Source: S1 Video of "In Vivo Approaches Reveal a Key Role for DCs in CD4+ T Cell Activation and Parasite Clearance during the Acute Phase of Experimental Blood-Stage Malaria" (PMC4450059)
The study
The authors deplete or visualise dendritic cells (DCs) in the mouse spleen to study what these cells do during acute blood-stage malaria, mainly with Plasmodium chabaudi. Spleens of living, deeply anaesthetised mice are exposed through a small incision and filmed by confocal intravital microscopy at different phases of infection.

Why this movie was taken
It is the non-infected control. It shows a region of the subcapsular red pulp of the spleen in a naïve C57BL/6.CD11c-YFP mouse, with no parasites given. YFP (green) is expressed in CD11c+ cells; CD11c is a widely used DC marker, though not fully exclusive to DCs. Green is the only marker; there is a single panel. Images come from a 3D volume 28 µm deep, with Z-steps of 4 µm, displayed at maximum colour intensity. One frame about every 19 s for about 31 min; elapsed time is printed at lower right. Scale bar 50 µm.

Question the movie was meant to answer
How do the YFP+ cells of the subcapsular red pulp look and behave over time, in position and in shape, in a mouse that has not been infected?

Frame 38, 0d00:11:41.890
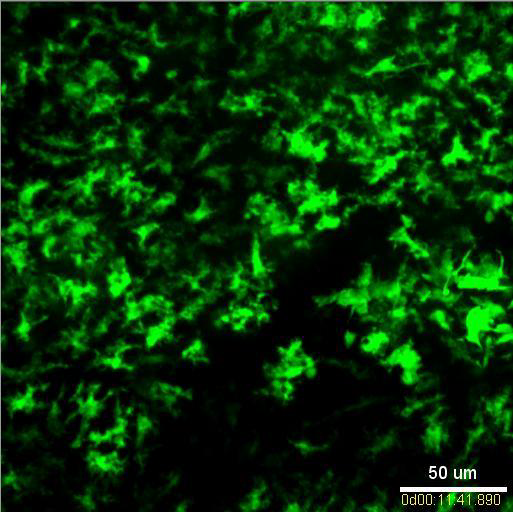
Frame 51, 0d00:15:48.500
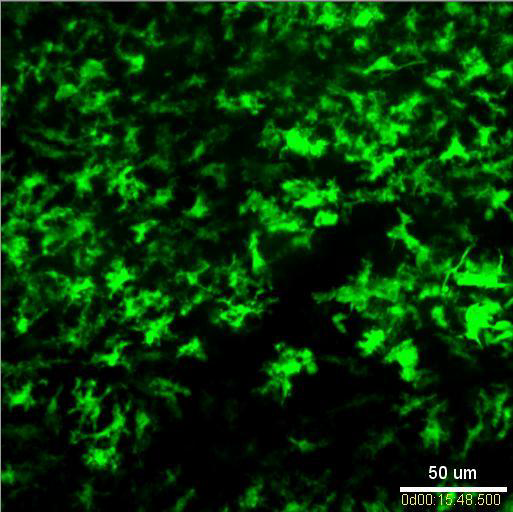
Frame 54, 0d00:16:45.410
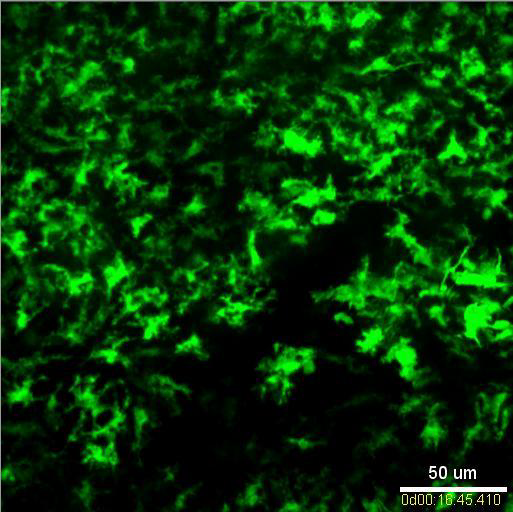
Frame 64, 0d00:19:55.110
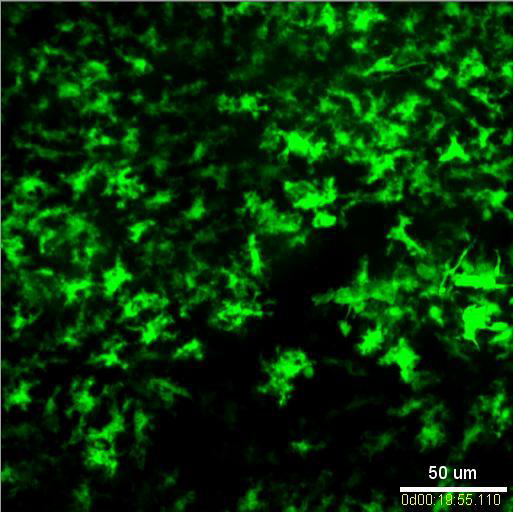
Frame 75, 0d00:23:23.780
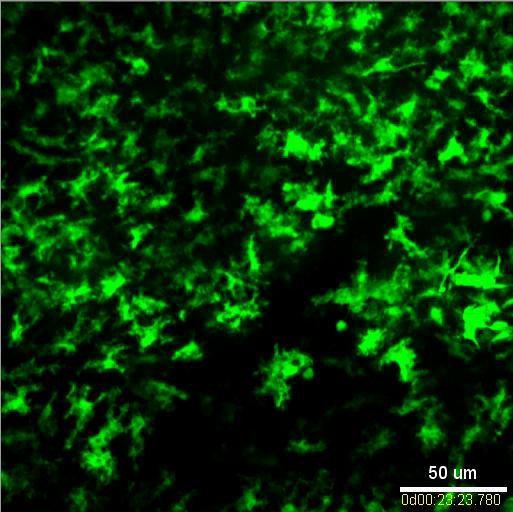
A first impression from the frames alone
Small YFP+ body leaves a compact CD11c+ cell and moves through repeated stretch and round cycles in a sessile network. Seen: a lobe on an arm is separate by about 11:04. It becomes a curved sliver, a V, a sphere about 5 µm wide, an oval, and then puts out a protrusion after 27:30 and advances into the band while neighbouring bodies stay put. It is the clearest independent mover in the field. Inference: at about 5 µm when round it is small for a DC. It could be a motile cytoplasmic fragment (cytoplast-like), a small CD11c-low lymphoid cell that had been touching the larger cell, or a cell seen only partly in depth. A live, anucleate DC fragment would be unusual and could carry antigen or MHC away from a sessile cell.

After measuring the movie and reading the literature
Tiny glowing body crawls among stationary spleen cells
In the one film of an uninfected mouse spleen, one bright body about 5 µm wide slips away from a larger stationary immune cell, rounds up and stretches again irregularly, and creeps about 15 µm, but the film cannot show whether it is a small whole cell or a piece of the larger one.

The tests that would identify this body cannot be run: there is no nuclear dye, membrane marker, blood tracer or Z-stack. What follows is one event in one naive mouse.

The subcapsular red pulp holds a dense network of CD11c-YFP cells that wave their dendrites without travelling. One small body behaves differently. Beside a compact stationary cell at a YFP-poor band, a dim lobe comes out at frames 30-31, is apart in projection by frame 36 (11:04), and wanders to the end. It is isolated in 62 of 65 later frames; the exceptions are the last three, when neighbouring signal comes close again. It is about 5 µm wide when round and up to 10 µm long when stretched. After drift correction it travels 14.5 µm net along a 39 µm path at 1.8 µm/min, with pauses, one trip up and back, and an advance into the band. Four of four sessile neighbours move 0.9-3.9 µm at 0.5-1.1 µm/min. It is the farthest mover of 121 automatic tracks, and none of five other fast tracks viewed is a free body. Shape changes recur without a period.

The first reader missed the opening: in frames 2-10 a tadpole-shaped lobe of similar size and brightness already projects from the same side, then withdraws and emerges again. This meets the reader's own test against a newly shed fragment, but a process that retracts and later breaks would look alike.

The favoured reading, by inference, is a small whole YFP+ cell crawling on and off a stationary one; YFP marks mixed cells. Against it, the body is small for a nucleated leukocyte and reaches display saturation when round, so 'CD11c-low' is not supported. A living DC piece remains possible at about one in four or five, and a body only partly in depth at about one in five.

One of four other movies, S8 on day 5 of infection, shows a comparable stalked separation, by eye. S2 shows no clear case; S6 and S7 are too coarse. So there is no replicate in naive tissue and no frequency.

The passages read call naive YFP+ cells non-motile or mostly sessile. The body is faster than the naive speeds in Fig 4A, but its displacement lies within that figure's scatter. Figs 2, 5 and 7 do not describe it. The nearest paper, PMC3063765, reports largely non-motile, heterogeneous YFP+ cells in the same tissue. What is left as new is the single wandering body; its identity is open.

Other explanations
(1) Living detached piece of the sessile cell (cytoplast-like), about 25%. For: small size; parent-like peak brightness when round; thread-like neck at f3-10 and f34; stalked separation in S8. Against: similar lobe already out at f2; no nuclear or depth test. An early process that later broke would fit both facts.
(2) Larger cell or process only partly within the 28 µm stack, about 20%. For: Z-steps of 4 µm, projection only. Against: closed, isolated outline in 62 of 65 frames; summed signal varies by only 12%, though it follows area (r = 0.93) and so is weak evidence.
(3) Process still joined by an undetected neck, about 10%. For: bridge values of 15-35 at times; compression hides faint links; neighbour signal nears it again at f98-100. Against: 15 µm net travel, bridge 0-15 from f80.
(4) Passive debris, about 3%. Against: pauses, reversals, extensions. No blood tracer, so not excluded by test.
(5) Drift, focus or display artefact, below 1%.

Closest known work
PMC3063765 (opened, passages), the nearest: same reporter and same tissue; YFP+ cells largely non-motile, extending and retracting dendrites, heterogeneous in CD11c, MHC-II, F4/80, CD11b; LysM-EGFP neutrophils patrol. Left as new: one small YFP+ body that leaves a sessile cell and travels.
PMC13419584 (opened, passages): motile anucleate neutrophil cytoplasts in inflamed lung capillaries, plastic in shape, shown with a nuclear dye. Same idea as the fragment rival; different cell, organ and state.
PMC5555644 (opened, passages): a CD11c-driven transgene appears in a small subset of B and T cells; different transgene, no imaging of this.
PMC7666582 (abstract opening only): migrating platelets; smaller than this body, from established knowledge.
Eight searches gave no paper on shed motile DC pieces in spleen; they cover open titles and abstracts only.

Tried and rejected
CFP T cells as size standard, about 11-14 µm at half maximum: goes against a lymphocyte, but 1.43 µm pixels and saturation make it unreliable. Summed intensity as proof of one whole body: it follows area in a projection. Periodic cycle: not found. S8 tracker: missed the moving stage. Other fast tracks in main: five viewed, none a free mover. Earlier half-maximum sizing in a check mixed in labels and is discarded. A check failed for a missing module.

